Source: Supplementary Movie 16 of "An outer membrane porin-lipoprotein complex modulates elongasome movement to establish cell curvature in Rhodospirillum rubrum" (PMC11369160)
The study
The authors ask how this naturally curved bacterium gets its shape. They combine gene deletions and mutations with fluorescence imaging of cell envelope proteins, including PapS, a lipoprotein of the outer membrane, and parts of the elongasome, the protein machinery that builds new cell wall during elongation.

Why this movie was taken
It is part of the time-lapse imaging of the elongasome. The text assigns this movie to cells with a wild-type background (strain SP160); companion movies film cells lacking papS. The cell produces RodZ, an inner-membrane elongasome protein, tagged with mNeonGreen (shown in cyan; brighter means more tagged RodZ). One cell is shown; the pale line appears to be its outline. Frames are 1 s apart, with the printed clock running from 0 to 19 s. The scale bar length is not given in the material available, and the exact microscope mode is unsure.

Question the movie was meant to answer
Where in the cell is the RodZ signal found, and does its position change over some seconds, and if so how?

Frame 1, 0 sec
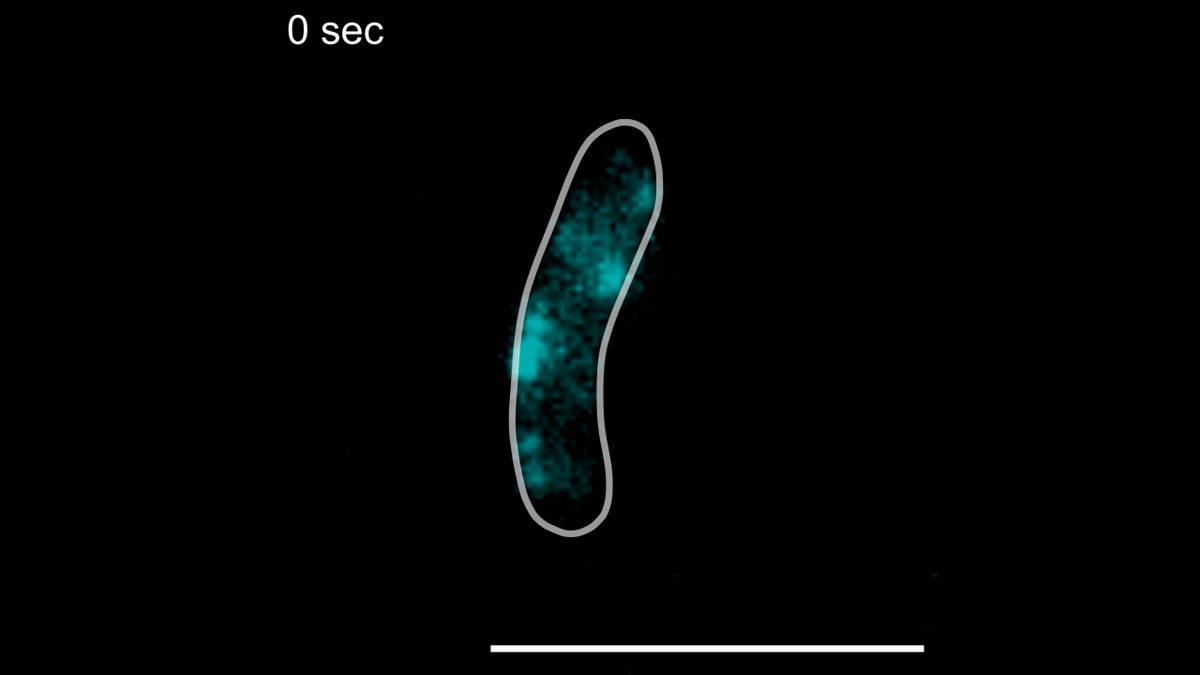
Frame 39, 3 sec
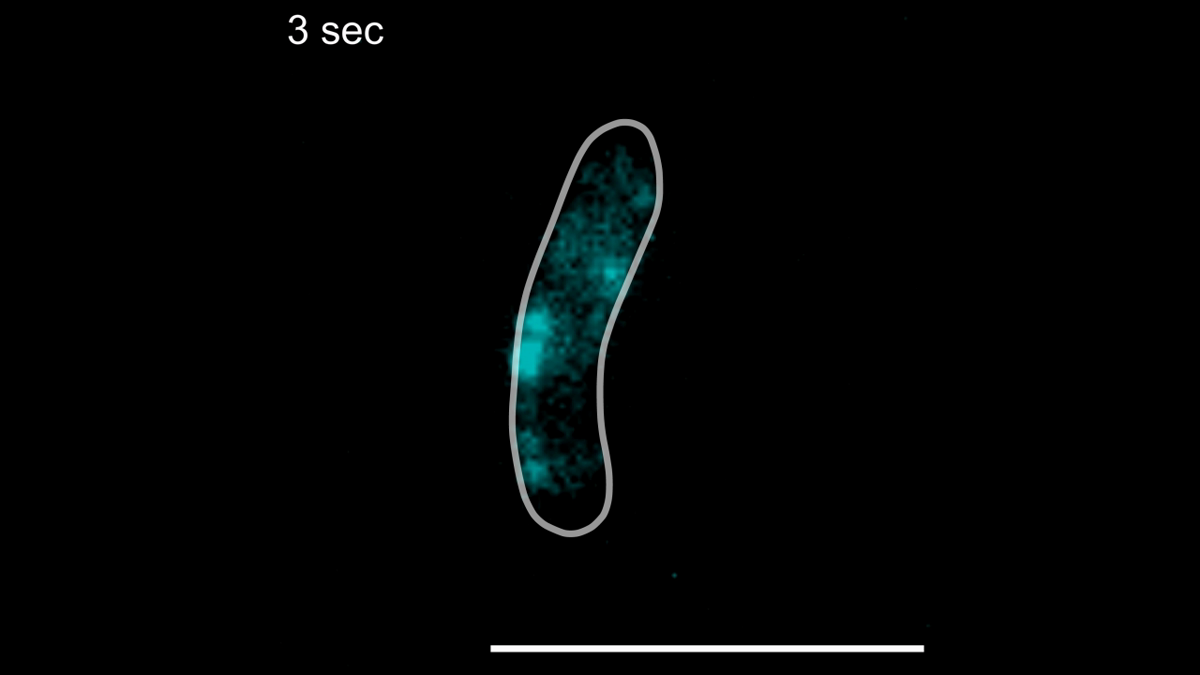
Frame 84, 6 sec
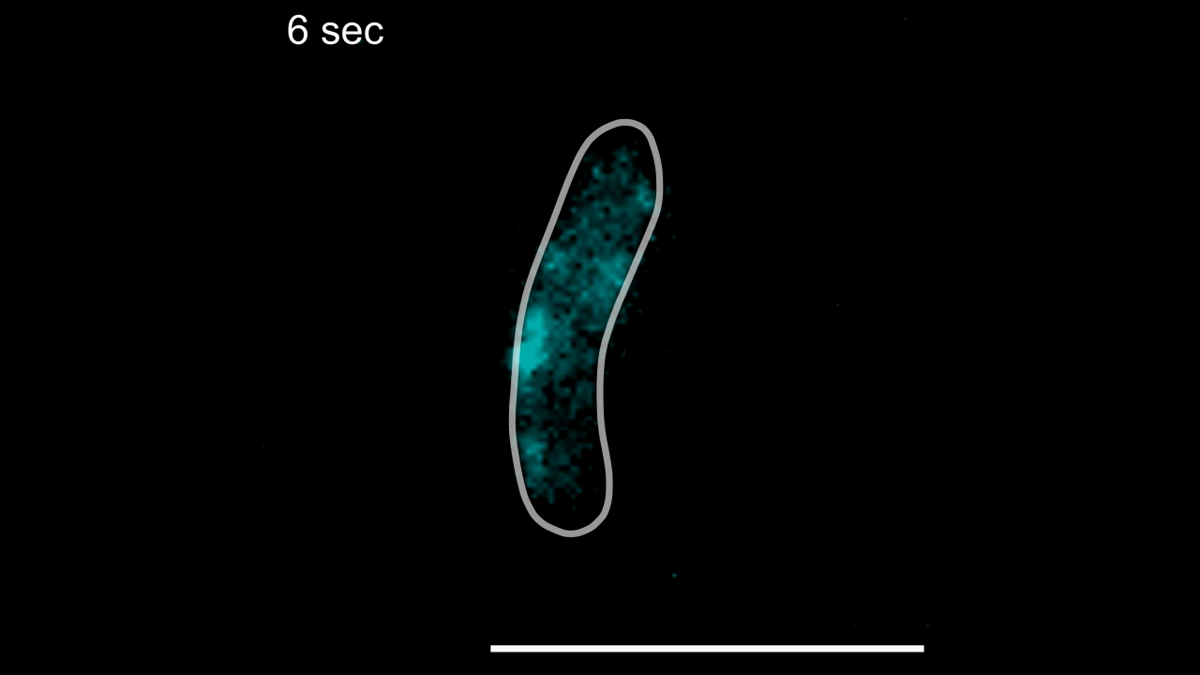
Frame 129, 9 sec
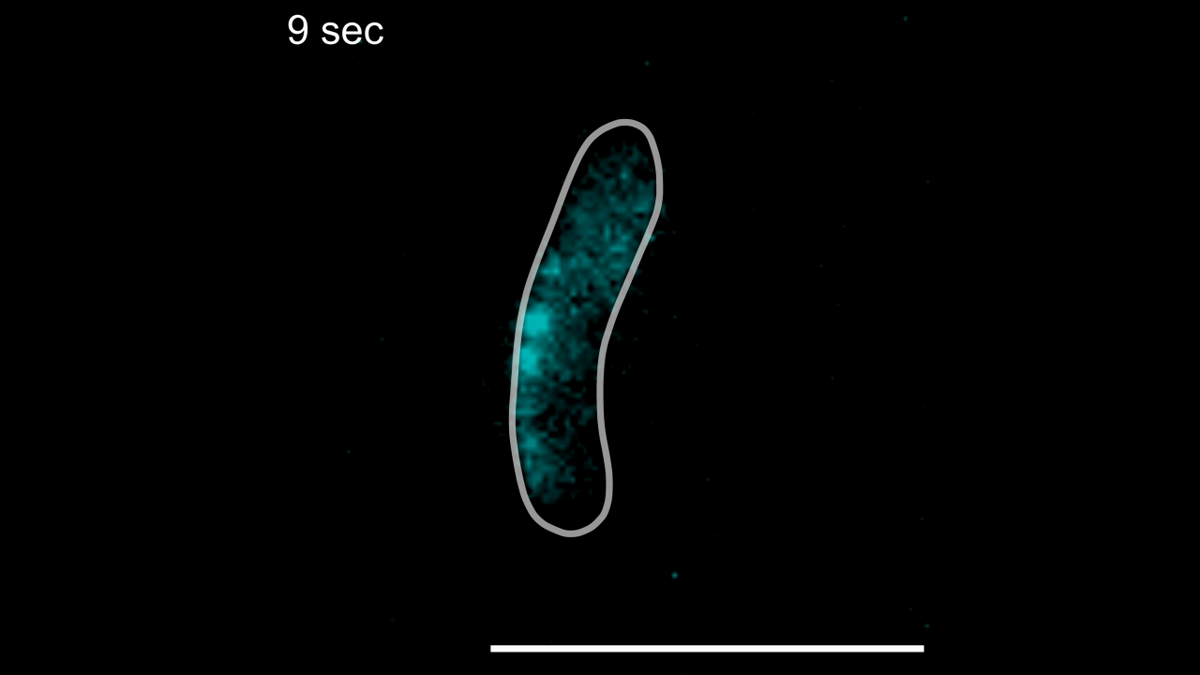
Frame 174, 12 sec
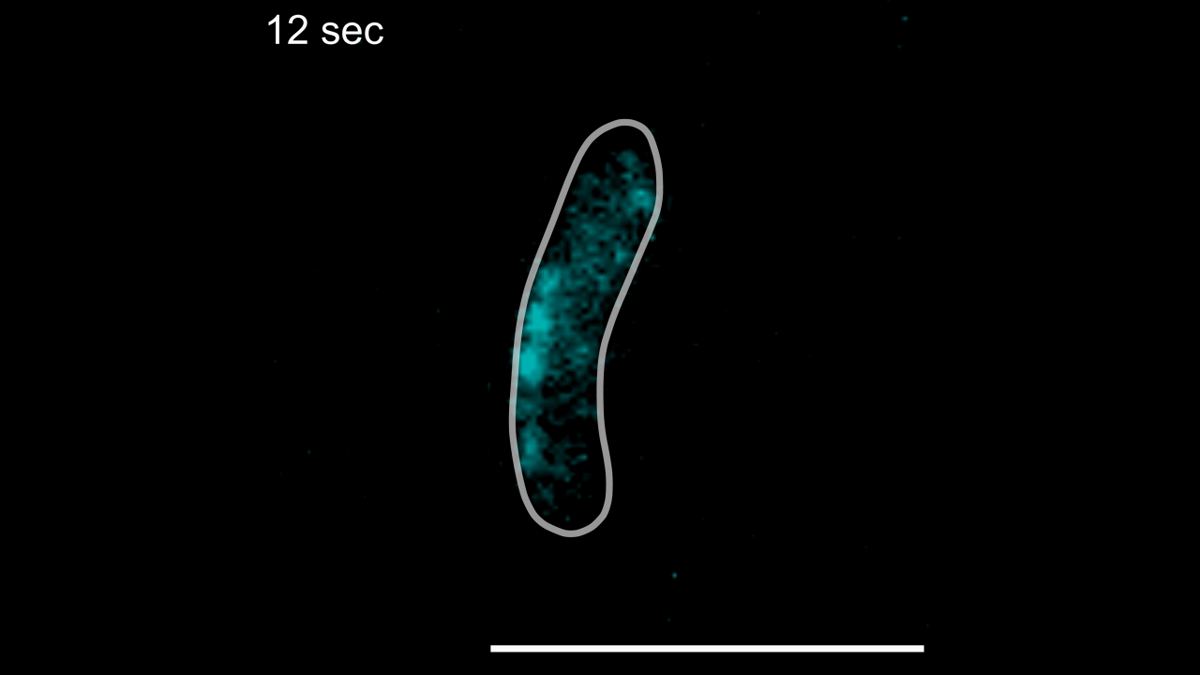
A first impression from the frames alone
RodZ holds a zone on the longer side of a curved cell and is not seen travelling around it. Frames: the strongest RodZ clusters stay on the convex wall near midcell in every second from 0 to 19 s, while the inner bend is mostly RodZ-poor. Known: in well-studied rods, elongasome complexes move around the circumference, and MreB in E. coli prefers inward-curving wall. Inference: this cell may retain elongasome components on its outer curve, perhaps through an envelope anchor such as PapS, so that more wall is made on the long side. Limits: this is one cell, the clusters saturate, and 19 s is too short for a full circuit at tens of nm/s. Motion along the viewing axis at the cell edge would also look like persistence.

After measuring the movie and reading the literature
Wall-building protein stays on cell's outer bend
In all seven wild-type curved cells measured, a protein of the wall-building machinery stayed concentrated on the outer side of the bend (one cell for 20 seconds, six for 30 minutes), as the source paper itself reports and plots.

What could not be shown comes first. These movies cannot tell whether RodZ circles slowly, why it stays, or whether more wall is made where it stays. The paper's own wall label gives about 1:1 between outer and inner side in 331 cells, against the reader's last step.

The observation itself holds. RodZ, part of the wall-building machinery of the curved bacterium Rhodospirillum rubrum, is brightest on the convex side in 20 of 20 seconds. The outer half is 1.6 times brighter on average, and this survives moving the signal about 90 nm against the drawn outline. Contrary to the reader, this movie is not clipped at 8 bits. The zone is neither rigid nor exclusive: its two main foci drift apart at about 8 nm/s each, a weaker one moves at about 44 nm/s, and an opposite focus starts almost as bright before fading. The bright zone moves only 0.03 µm across the cell, which argues against a lone cluster circling at 20 nm/s or more, but not against slower motion or replacement.

It repeats. In the 30-minute wild-type movie, 6 of 6 cells favour the outer side in 16 of 16 sampled times, making 7 of 7 with this cell. Without papS, 8 of 9 cells have no steady side. The ninth, a straight cell, keeps RodZ on one side in 16 of 16 times; an outline misplaced by about 0.17 µm could explain most of it, but this is unproved.

PapS-dependent retention fits best. The main rival is that bending draws RodZ. One bent and one mildly bent papS-lacking cell have no outer bias (7 and 5 of 16 times), which speaks against it, but two cells with sparse signal are little. The tagged RodZ also roughly halves the bend of wild-type cells, a limit on the whole experiment. The cause here is therefore inferred, helped by the paper's slower single molecules on the outer side and overlap with PapS.

None of this is new. The text says that foci assemble at the outer curve and persist, staying or moving slowly lengthwise, citing this movie. Supplementary Fig. 15a shows what is by eye this cell and names it as the source of the Fig. 9 kymographs. Fig. 8 gives the population and Fig. 10 the model. The nearest other paper opened, on Helicobacter, places MreB at negative and a bactofilin at positive curvature. The observation is real, the retention reading is the authors' own, and the growth step is unproved.

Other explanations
1. Bending itself draws RodZ and PapS acts by bending the cell (about 12%). For: ΔpapS cells are nearly all straight, so shape and genotype are confounded. Against: one bent ΔpapS cell (fitted sagitta 0.34 µm; wild type 0.27-0.57) has ratio 1.03 and is outer-biased in 7/16, and a mildly bent one (0.18 µm) 0.73 and 5/16. Two cells with sparse signal only.
2. Projection: motion along the viewing axis at the edge looks like parking (about 5% as whole cause; likely adds to stillness). It predicts equal brightness at both edges, not the 7/7 outer bias. Slow circling is not excluded.
3. Outline misplacement (about 2% for the wild type): shifted about 0.17 µm, the most adverse way, mean ratios of all six Movie 17 cells still exceed 1 (1.22-2.11), though one falls to 10/16 times. Outer directions differ between cells but most point up the image, so a common offset was a fair concern.
4. Bleaching, 8-bit clipping, repeated frames (under 1%): rejected.

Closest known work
PMC11369160 (source; opened): same cell, same observation, same PapS explanation, with populations and tracking. Nothing is left as new.
PMC7012605 (Helicobacter pylori; opened at passages): wall growth enhanced at both curvature extremes, MreB at negative and bactofilin CcmA at positive Gaussian curvature; differs in species and in MreB preferring negative curvature.
PMC8938487 (Bdellovibrio; abstract only): a convex-face enzyme makes curvature by editing wall.
PMC6052060, PMC5876373 (E. coli; abstracts only): RodZ changes MreB's curvature preference in straight rods; no PapS.

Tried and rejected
Outline misplacement, 8-bit clipping, bleaching and repeated frames as causes of the wild-type bias. Correlation of RodZ with local outline curvature (-0.09) discarded: the spline was over-smoothed. A check missed one cell in each long movie; a check recovered both (6 and 8 cells). The last part of a check crashed; peaks redone in a check. My first statement that ΔpapS cells lack any consistent bias was too wide: 1 of 9 has one. Axial motion as a new finding: it is in the text.

